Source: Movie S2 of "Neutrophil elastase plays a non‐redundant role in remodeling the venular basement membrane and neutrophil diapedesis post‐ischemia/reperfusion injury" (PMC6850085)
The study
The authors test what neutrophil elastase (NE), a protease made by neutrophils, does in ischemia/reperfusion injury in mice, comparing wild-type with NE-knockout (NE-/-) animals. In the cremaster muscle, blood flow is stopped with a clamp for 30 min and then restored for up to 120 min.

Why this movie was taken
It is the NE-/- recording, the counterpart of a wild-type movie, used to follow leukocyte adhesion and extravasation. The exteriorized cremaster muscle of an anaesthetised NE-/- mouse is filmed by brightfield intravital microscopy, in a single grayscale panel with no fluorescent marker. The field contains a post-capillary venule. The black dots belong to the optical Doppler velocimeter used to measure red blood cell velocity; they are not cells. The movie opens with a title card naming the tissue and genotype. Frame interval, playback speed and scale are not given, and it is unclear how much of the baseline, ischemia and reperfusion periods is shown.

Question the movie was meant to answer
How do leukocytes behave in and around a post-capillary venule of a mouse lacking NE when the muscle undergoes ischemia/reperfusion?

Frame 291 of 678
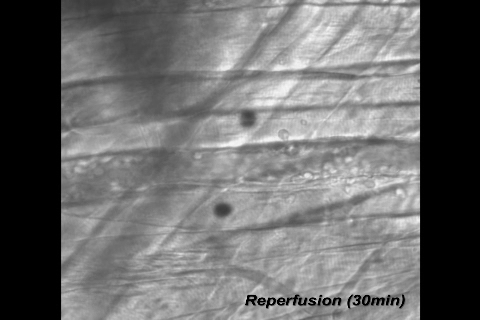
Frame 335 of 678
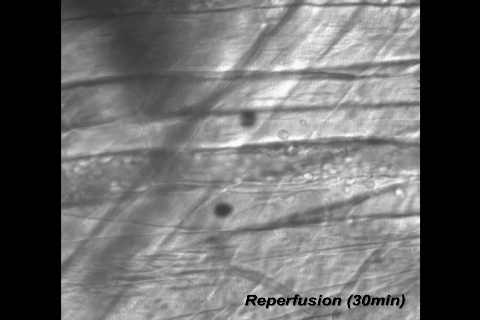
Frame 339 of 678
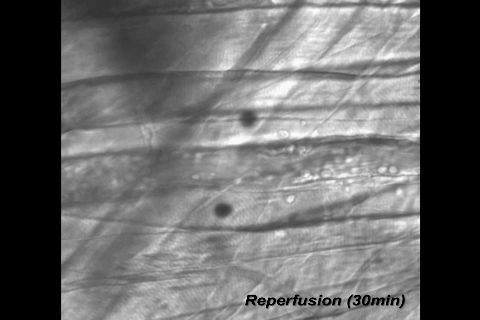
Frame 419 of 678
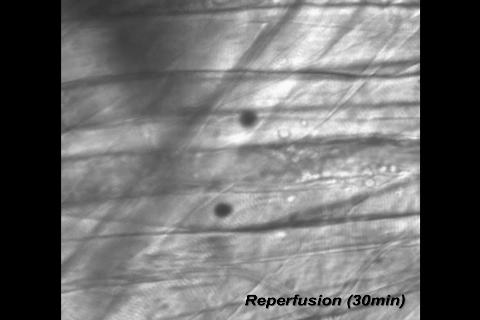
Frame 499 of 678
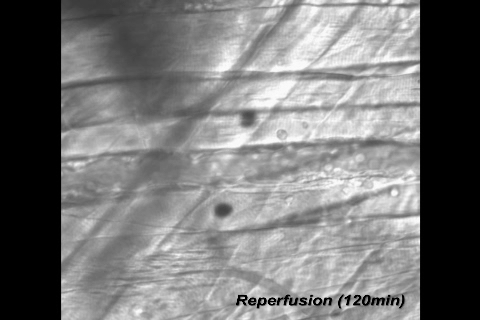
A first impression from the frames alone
Leukocytes stay on the elastase-deficient venule wall for 90 min with no matching build-up in the tissue. Seen: rounded cells hold to the wall against a flickering lumen at both reperfusion labels. The few bodies outside keep their places, no cell visibly crosses, and no clear rise in tissue cells appears between 30 and 120 min. Known: in wild-type muscle, adhesion after ischemia/reperfusion is normally followed by emigration within this time. Inference: the missing protease may limit a step after arrest, such as finding an exit, crossing the endothelium or pericytes, or penetrating the basement membrane, rather than capture itself. One field, short clips and shifting focus leave this open.

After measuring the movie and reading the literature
Without elastase, white cells stall at vessel wall
In one filmed muscle vein of a mouse lacking neutrophil elastase, white blood cells were stuck to the wall at both 30 and 120 minutes after blood flow returned but did not visibly build up in the tissue, which is what the source paper already reports and explains.

The movie follows one venule in the cremaster muscle of an elastase-deficient mouse. The first reader saw leukocytes at the wall at 30 and 120 min of reperfusion with no matching build-up in the muscle, and inferred a block after arrest.

First, what did not hold or could not be tested. The claim that leukocytes "stay" is not shown for individuals: only 11 of 34 wall spots recur between the clips, against 29 of 34 and 22 of 32 within clips. Refocusing alone lowers recurrence to 14-15 of 34, so turnover is not shown either. Wall counts fall from 16 to 7 by one detector and hardly change by another. No cell was tracked across the wall. My lumen-flicker measure failed as a flow test.

The tissue part holds, in this one field. Bright round bodies beside the vessel number 5 at 30 min and 5 at 120 min (1 and 2 at the stricter level). In the single wild-type movie the same detector rises from 10 to 24 (3 to 13), and that rise is not due to sharper focus. Three focus levels at 30 min agree in the knockout; none could be compared at 120 min. The detector misses some grey ring-like bodies, but six chosen ones keep their places. In the mesentery movie, strict bright-body counts are 18-23 in the wild-type field and 3-7 in the knockout field, while dark bodies do not differ.

The movie thus shows arrest without visible accumulation in one plane. It does not show the cause or the wall layer. The source paper supplies both with group data. Its Fig 3A plots this time course, with adhesion unaffected and extravasation 94% lower, and cites this movie. Confocal counts place extra neutrophils inside the venular basement membrane, whose low-expression regions fail to enlarge, and transfer experiments point to the neutrophil's own elastase. The block is not general: knockout mice respond normally to several other stimuli.

Hidden cells out of focus are unlikely as the main cause, chiefly because of the paper's confocal images. Mislabelled timing cannot be excluded from pixels, given the small drift, but nothing requires it. Frames 421-471 look like a dissolve.

Related papers on exit through low-expression regions and elastase-driven reverse migration give context. The finding is therefore the source paper's central result. What remains open, trapped individuals or a replaced pool, is a weak hint that these clips cannot settle.

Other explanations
1) Emigrated cells outside the focal plane. FOR: one plane, focus strongly affects counts (WT 30 min falls from 3 to 1 at 0.08 on refocus). AGAINST: three focus levels in NE-/- at 30 min all stay at 1-2; but no second focus level was available at 120 min, so the movie alone does not exclude it. The paper's confocal images do. About 5% as main cause.
2) Turnover of wall cells, including detachment or return to the lumen. FOR: 11/34 recurrence. AGAINST: focus alone gives 14-15/34. About 30% that it contributes; compatible with the main explanation.
3) Reduced capture or poor flow. AGAINST: wall cells are visible at both times; paper reports equal adhesion and hemodynamics. My lumen measure cannot decide flow. Under 5%.
4) Clips closer in time than labelled. FOR: drift only 1-1.6 px and 6 of 6 chosen bodies in place. AGAINST: wall pattern differs, though focus confounds this. Not excluded by pixels; about 5%. The stationary bodies may be resident cells (inference).

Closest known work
PMC6850085 (opened; source and nearest): same mouse, model, time course and conclusion; nothing of the claim is left as new. Nearest others opened in passages: PMC3448630, neutrophils exit through enlarged basement-membrane low-expression regions aligned with pericyte gaps: same exit step, but no NE-/- I/R test seen in the passages read. PMC4504024, LTB4-elastase axis cleaves JAM-C and drives reverse transendothelial migration: same enzyme and vessels, opposite direction of movement. PMC2365620 (not opened, abstract opening): metalloproteinase inhibitor study separating arrest from basement-membrane passage in hamster cheek pouch. Left as new: only the untested question of individual trapping versus turnover.

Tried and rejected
LoG spot counting in tissue: over 100 hits, mostly muscle texture; replaced by a roundness filter with a WT positive control. Loss of wall-spot identity as proof of turnover: rejected after the focus control. Lumen flicker as a flow measure: rejected, it is low before ischemia and higher during it. Frames 421-471 as biology: rejected, likely dissolve. Dark-body counts as evidence: no separation in S3. Four literature searches, not exhaustive.

